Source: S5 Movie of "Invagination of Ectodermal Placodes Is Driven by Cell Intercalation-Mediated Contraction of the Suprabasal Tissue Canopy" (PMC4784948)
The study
The authors ask what cells do physically while ectodermal placodes (local epithelial thickenings that give rise to teeth, hair follicles and mammary glands) change shape in mouse embryos. They use live imaging, cutting and inhibitors, mainly on molar tooth primordia.

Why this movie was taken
To follow individual suprabasal cells (epithelial cells above the basal layer) in living tissue. It shows cultured frontal slices of mouse molar tooth primordium, about E12.5 (stage given for the related movie), with no drug or cut described. Tamoxifen-induced Cre in mT/mG mice labels a random subset of cells with membrane GFP, shown in greyscale. Three confocal time-lapses are stacked vertically, described as nearby optical sections. In each, red and yellow arrows mark two neighbouring suprabasal cells, outlined in matching colours at the start, middle and end only. Buccal (cheek) side is left. Clock is hh:mm, 8 min per frame; the top panel ends at 02:56, the others at 02:16. Some frames may be held still. No scale bar.

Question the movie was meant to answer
How do the positions and shapes of neighbouring suprabasal cells, relative to each other, behave over time?

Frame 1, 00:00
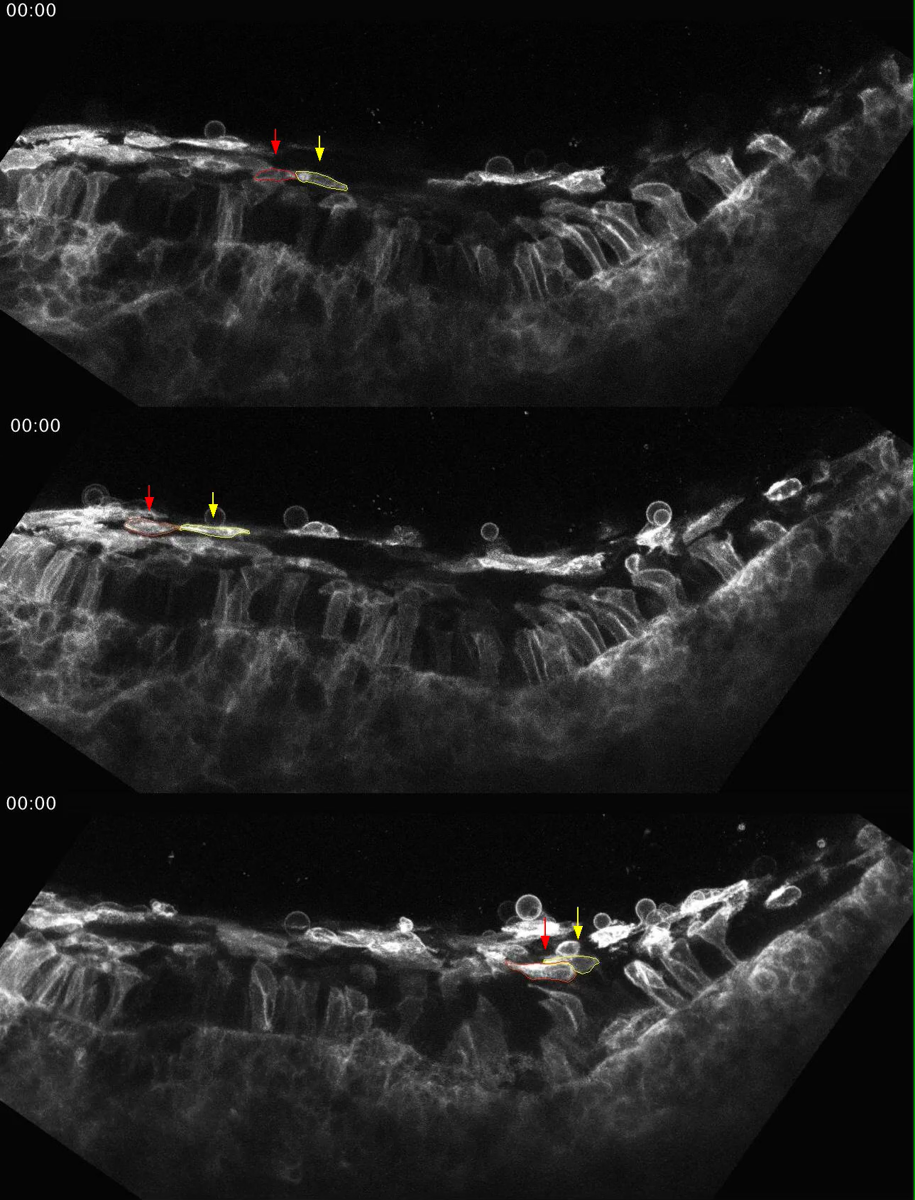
The early molar primordium is a thickened oral epithelium bending into the jaw mesenchyme. Tall basal cells stand on the basement membrane, with flatter suprabasal cells stacked above them and a thin superficial layer, probably periderm, facing the oral cavity. Because Cre switched on membrane GFP in only some cells, individual outlines stand out, and the dark gaps between labelled epithelial cells are probably filled by unlabelled neighbours rather than empty.

At the start the epithelium already forms a shallow basin, rising steeply on the lingual side. Columnar basal cells there lean and curve, their upper ends directed toward the placode centre while their bases stay on the mesenchymal border. That posture would fit an inward pull from the upper layers, but a single frame cannot show force. The suprabasal cells lie elongated along the tissue plane. The marked pairs in the top and middle slices meet end to end, whereas the pair in the bottom slice already partly overlaps, one cell wedged above the other.

The movie tests whether such neighbours keep their places, change shape, or slide past one another. If many cells slid together and overlapped more, the layer would shorten and thicken, which could draw the flanks inward. Simple shortening of each cell is the alternative.

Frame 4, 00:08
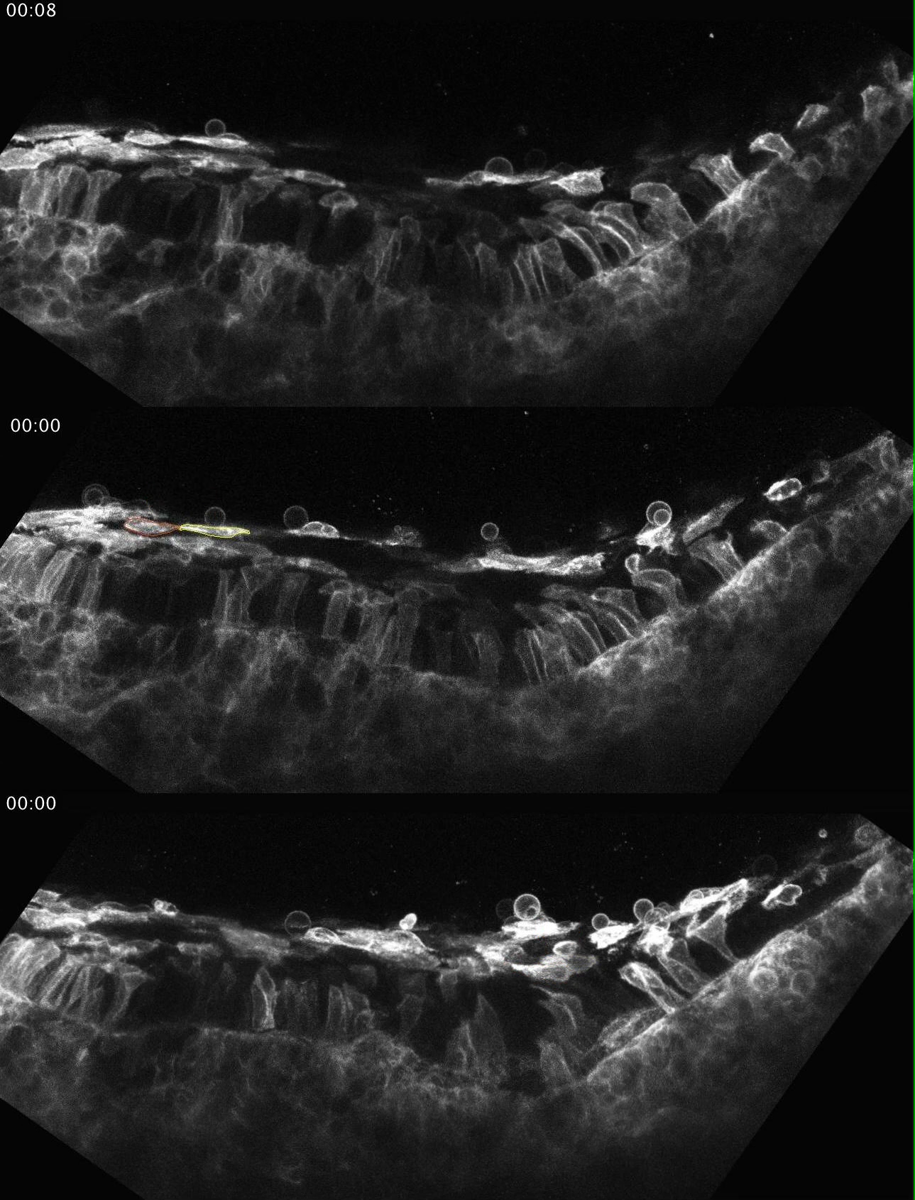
The suprabasal neighbours keep their arrangement over this first step, so any sliding must be slow compared with eight minutes. In the top slice the marked pair still lies end to end along the tissue plane. In the bottom slice the partly overlapping pair remains stacked, with no clear gain in overlap. The lingual basal cells also keep their lean and their footing on the mesenchymal border, and the basin is no deeper.

Several basal cells on the buccal side of the top slice now show sharper outlines, most likely because the focal plane shifted slightly rather than because the cells changed shape. In the bottom slice, the small rounded profile just above the pair looks flatter; this could be a real adjustment or a different level through the same cell. The bottom clock still reads 00:00 although its image has changed slightly, so I would not derive a rate from it. The middle slice is still held at its starting point.

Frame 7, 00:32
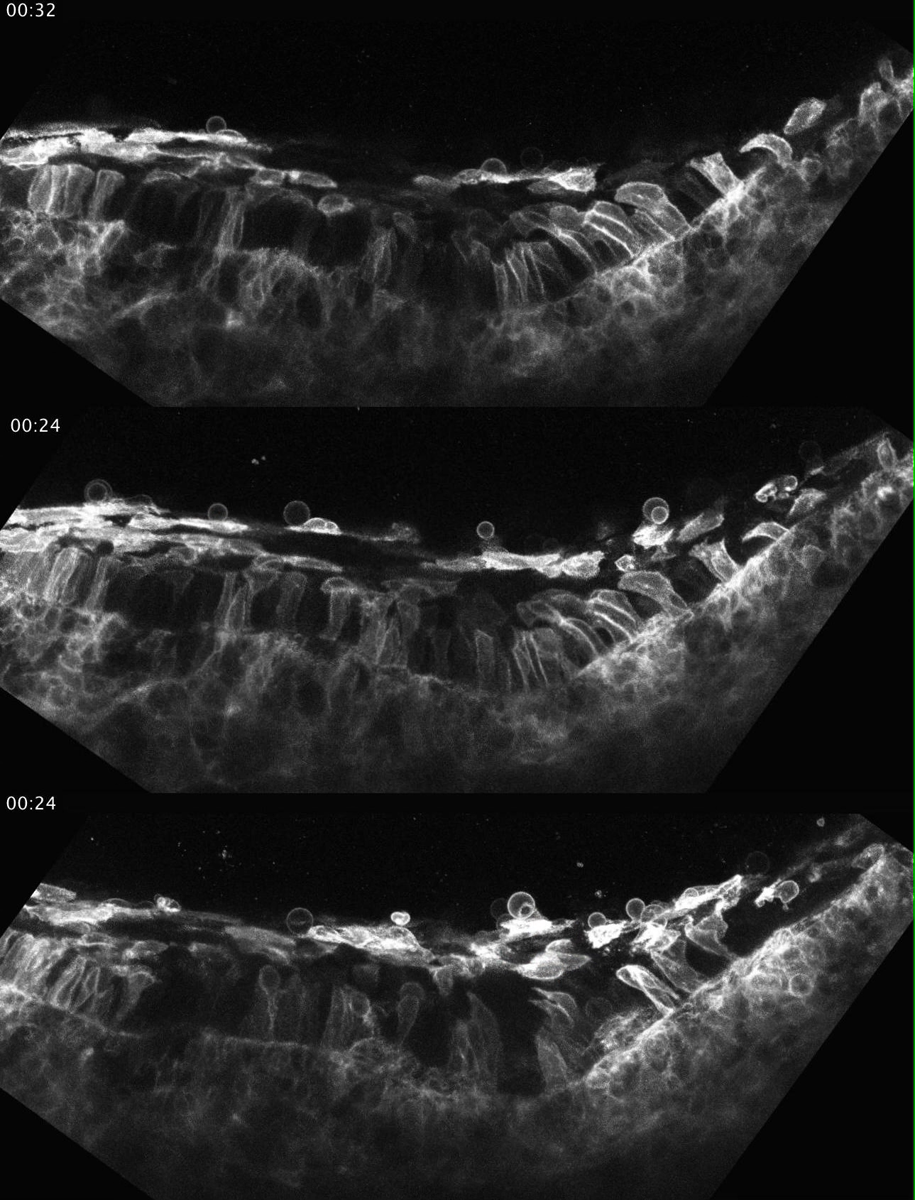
The lingual basal cells keep their feet along the mesenchymal border while some upper ends lean a little further toward the placode centre. In the middle slice, a large cell partway up the slope trades a hooked, upright top for a flatter one aimed inward. In the top slice, leaning cells at the inner edge of the same flank push their upper ends further over shorter, more central neighbours, which bulge less far up. Sharper focus exaggerates this, but the tips advance over successive steps. A pull through the suprabasal layer could do it, as could the cells' own crawling.

The marked suprabasal cells change shape before they exchange places. In the bottom slice the lower, buccal cell draws in its long buccal tail and becomes plumper. In the top slice the buccal cell also shortens, and only a thin bridge joins it to its lingual neighbour. Cell shortening is therefore already under way, while the middle pair still runs roughly end to end.

In the bottom slice, two basal cells acquire rounded tops above narrow lower parts. They may be rounding near the top of the layer before division, though no division is visible.

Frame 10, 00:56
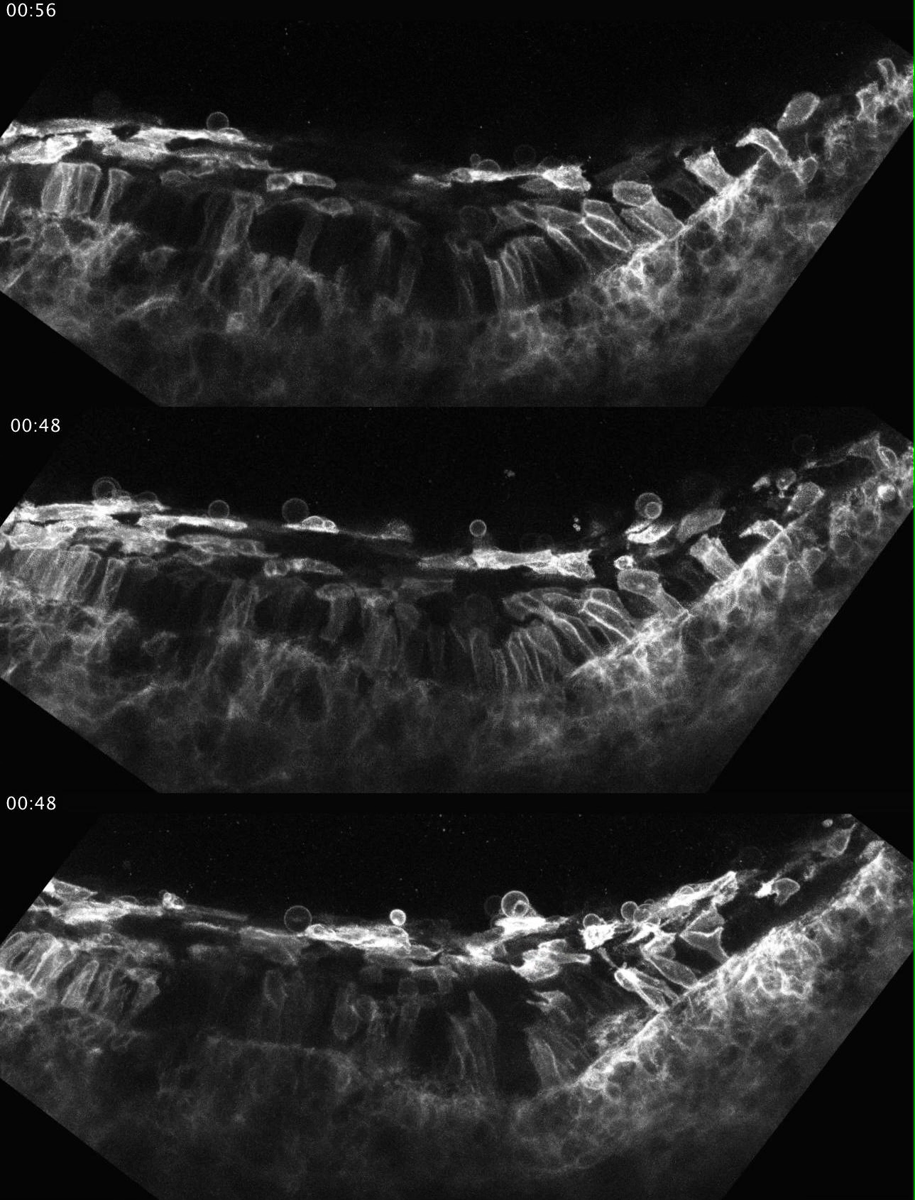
The lingual flank reshapes mainly at its upper side: the basal cells hold their footing at the mesenchymal border while their upper ends thicken or shift slightly inward. In the middle slice, the large cell partway up the slope draws its arched top into a blunter head above a narrow stem that still reaches the border. Its cytoplasm is probably moving upward, and rounding before division is an alternative, though no division follows here.

The suprabasal neighbours are now moving closer. In the top slice the buccal marked cell has contracted from a flat spindle into a short, rounded profile, and the tip of its lingual neighbour begins to rest on its upper shoulder. In the bottom slice the lower cell is plump, while the profile above it pushes out a thin lingual process with a small swelling at its end. Meanwhile the two flanks of the primordium have drawn together by about 4% in the top and middle slices. They move in opposite directions, so a simple shift of the specimen cannot explain it.

In the bottom slice, a cell on the lingual slope puts out a fine process from its upper end in the latest image, perhaps a protrusion. The rounded basal cells seen earlier give way to clustered rounded profiles, but a division cannot be traced.

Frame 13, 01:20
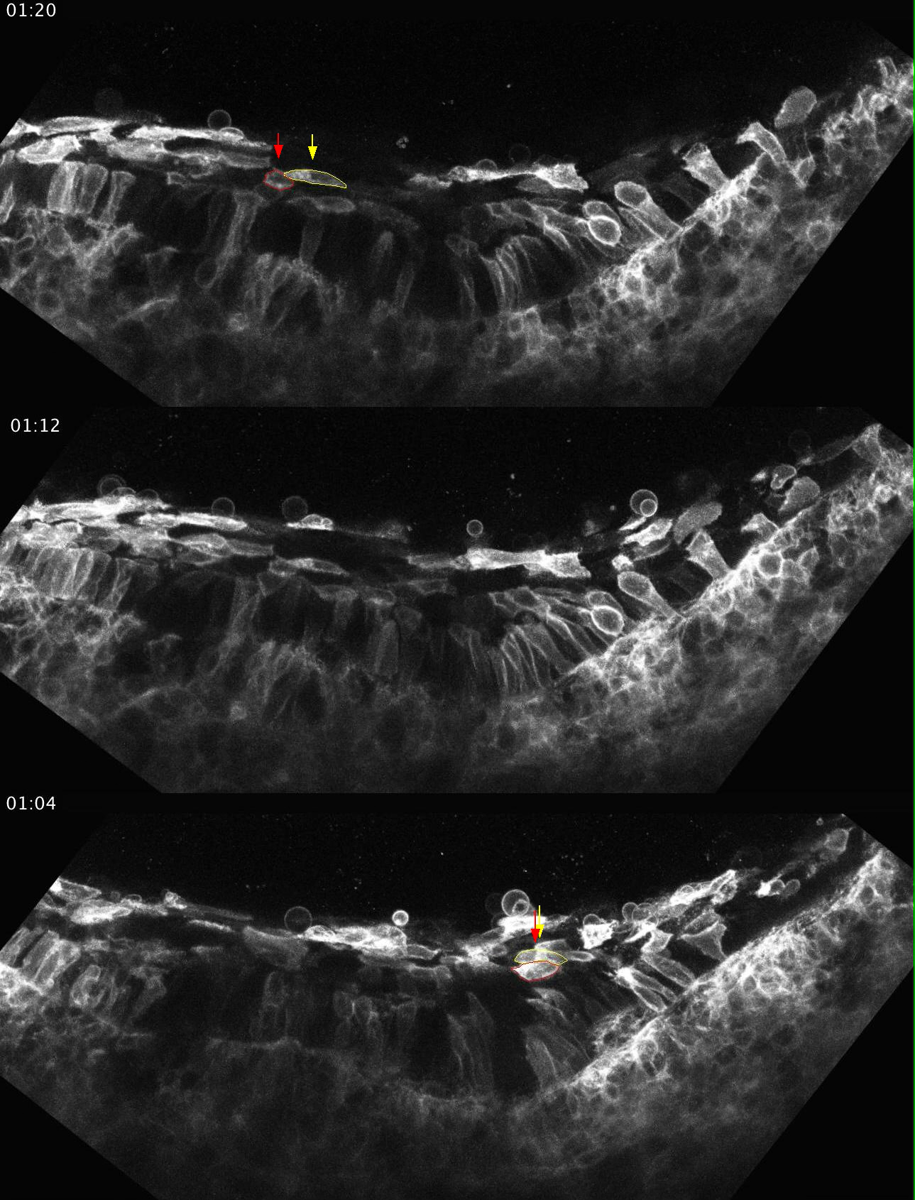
The suprabasal neighbours now give the first direct support for sliding. In the bottom slice the upper cell, as outlined, has shifted buccally by about half its length while its partner hardly moved, so the share of it lying over the partner rises from just under half to about 85%. Stacking like this shortens the row and thickens the layer. The outline leaves out the thin lingual process and spans two adjoining profiles, so the exact gain depends on how the cell was traced. In the top slice, the pair that met end to end has the lingual cell's tip resting over its buccal neighbour. The buccal cell is about a third shorter than at the start, so cell shortening, or a section near its edge, contributes. The middle pair is not outlined.

The two flanks of the primordium have come roughly 5% closer since the start in all three slices, as a contracting upper layer would predict, though the floor of the basin has not visibly deepened.

On the lingual slope, one basal-layer cell swells from a slender, slanted shape into a smooth oval within about 24 minutes, in both the top and middle slices. That speed suggests rounding before mitosis, though no division follows yet. The larger cell beside it still has a blunt head and a narrow foot at the mesenchymal border.

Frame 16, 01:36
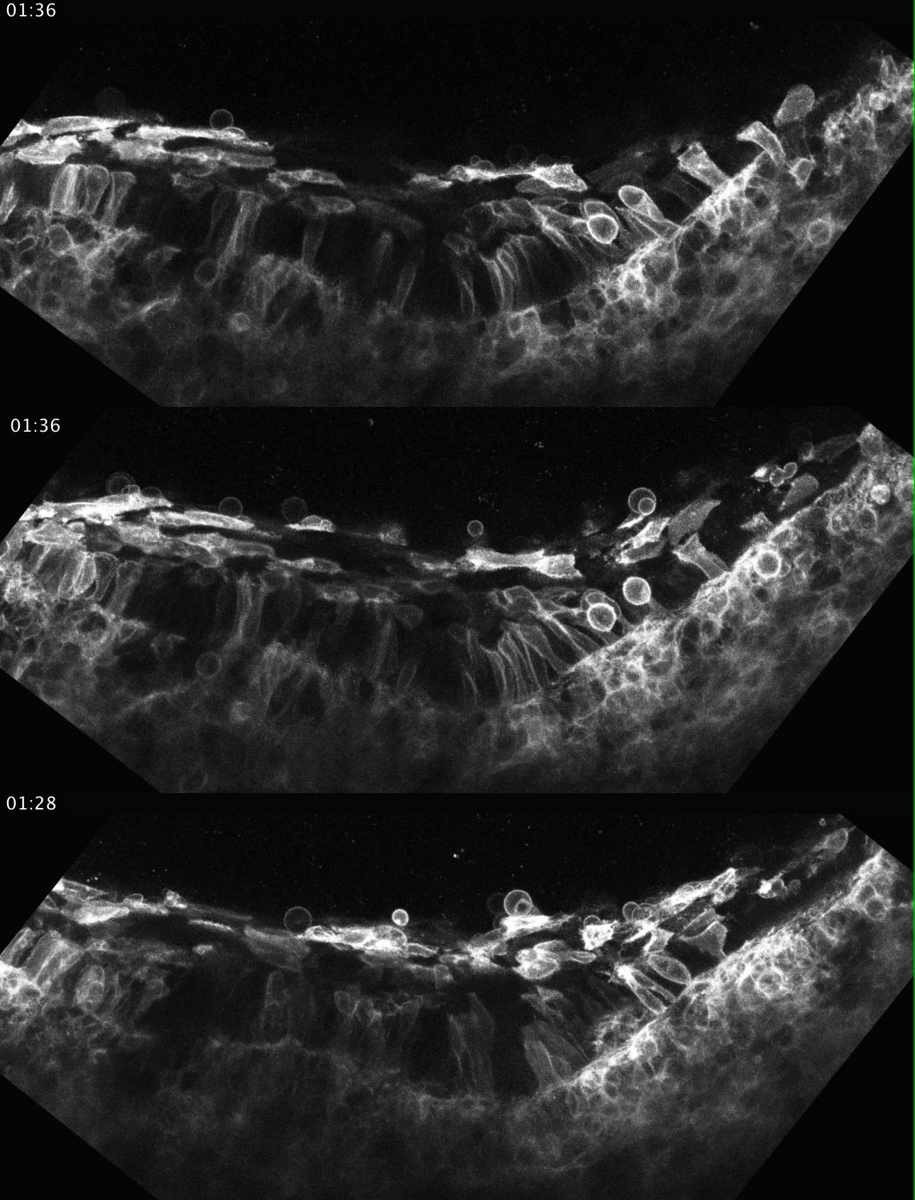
The large lingual basal cell that kept a blunt head and narrow foot now rounds up, most likely entering mitosis. In the middle slice, over about 24 minutes, its head fills into a tapered oval and then a bright sphere near the upper side of the basal layer, while its stem disappears from view. The top slice still shows it tapering, but that picture was held from 01:12 to 01:28 while its clock ran on; it now resembles the middle slice at about 01:20, so it probably shows an earlier stage of the same rounding. The cell beside it, already rounded, stays full, with no cleavage furrow in either. In the bottom slice another slender flank cell swells to an oval. Rounding probably relies on cortical actomyosin tension and swelling, as in other epithelia; it locally reshapes the flank, so not every basal cell shape change here reports an inward pull.

The suprabasal neighbours go on interleaving. In the top slice, what appears to be the lingual cell's buccal extension now reaches back over much of its short neighbour, more than the tip contact before. The bottom pair, now without outlines, still appears as compact, stacked profiles.

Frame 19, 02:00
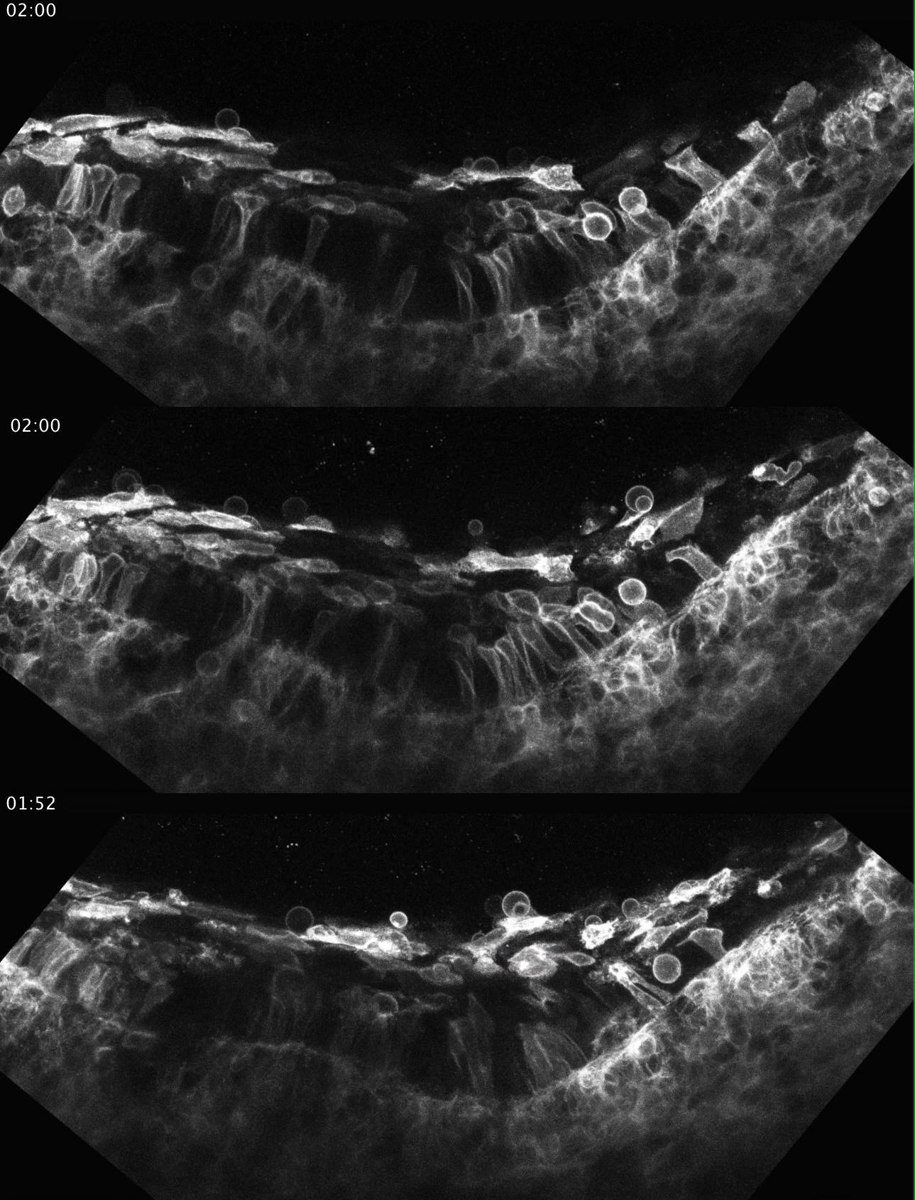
The first rounded basal cell of the lingual flank now divides, confirming the mitosis inferred earlier. In the middle slice it is still a sphere at 01:52, and one frame later it is pinched into two lobes, so cleavage began within about eight minutes, presumably driven by an actomyosin ring. The lobes lie roughly across the basal layer, one nearer the suprabasal cells. In molar placodes, divisions with this orientation are enriched and stratification depends on cell division (PMC4760321), though these daughters' fates cannot be known yet. The larger neighbour completes rounding in the top slice, and the body beneath it gains its own outline and plumps, so it is a separate cell rather than a foot. Another flank cell in the bottom slice becomes a full sphere.

Farther up the slope, a non-rounding cell bends its upper end toward the placode centre in the top and middle slices while its foot stays on the mesenchymal border. That fits an inward pull better than mitotic swelling does, although active crawling remains possible. Nearer the placode centre in the top slice, a tall buccal basal cell widens its head into a goblet above a thinning stem.

The suprabasal neighbours in the top slice stay overlapped without clear further sliding. The flanks continue to converge, while the basin floor is no deeper to the eye.

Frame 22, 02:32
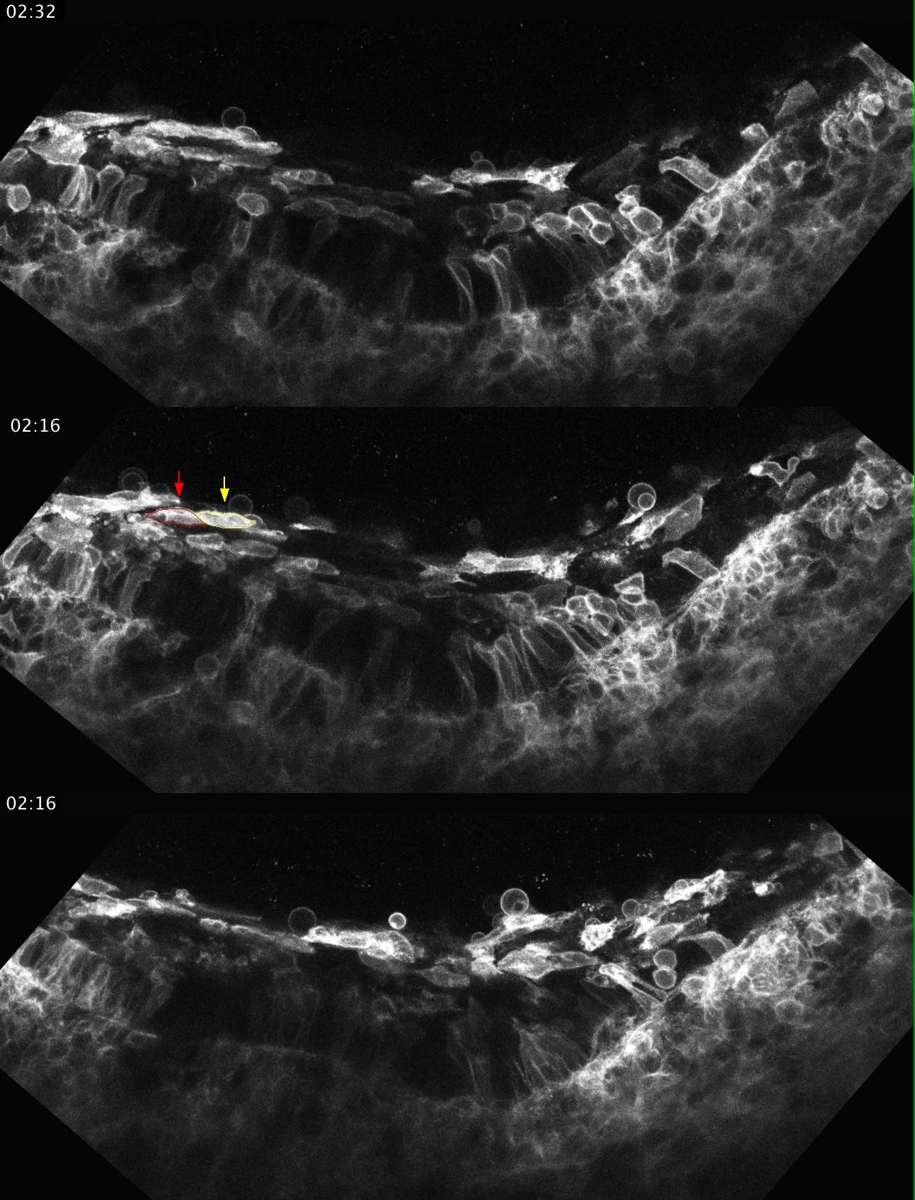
Basal cells divide on both flanks, while the marked suprabasal pair in the middle slice hardly changes its end-to-end arrangement. On the lingual side, the larger rounded cell divides: in the middle slice its sphere at 02:00 is two stacked bodies by 02:08. The top slice shows the first cell pinching at 02:16 and both cells divided at 02:32, the same sequence as the middle slice but 16 to 24 minutes later by its clock. The top picture was held earlier and its clock skips 02:24, so these are probably not new divisions. In the bottom slice a third sphere, intact at 02:08, becomes two small stacked spheres by 02:16. A labelled cell at the buccal edge is also spherical.

Toward the centre, the goblet-shaped buccal cell narrows its stem to a neck and its head condenses into an oval at the base of the suprabasal layer. This looks like delamination, in which a basal cell withdraws its foot and moves up, rather than rounding for mitosis, and the study's S6 movie follows this cell as such.

The middle pair, now outlined at its 02:16 endpoint, overlaps only at the tips although the cells' centres are closer. Sliding therefore varies between neighbours, since the bottom pair stacked far more. Farther up the lingual slope, the non-rounding cell straightens its hooked top into a slanted body leaning inward, consistent with continued pull. The basin floor has not visibly deepened.

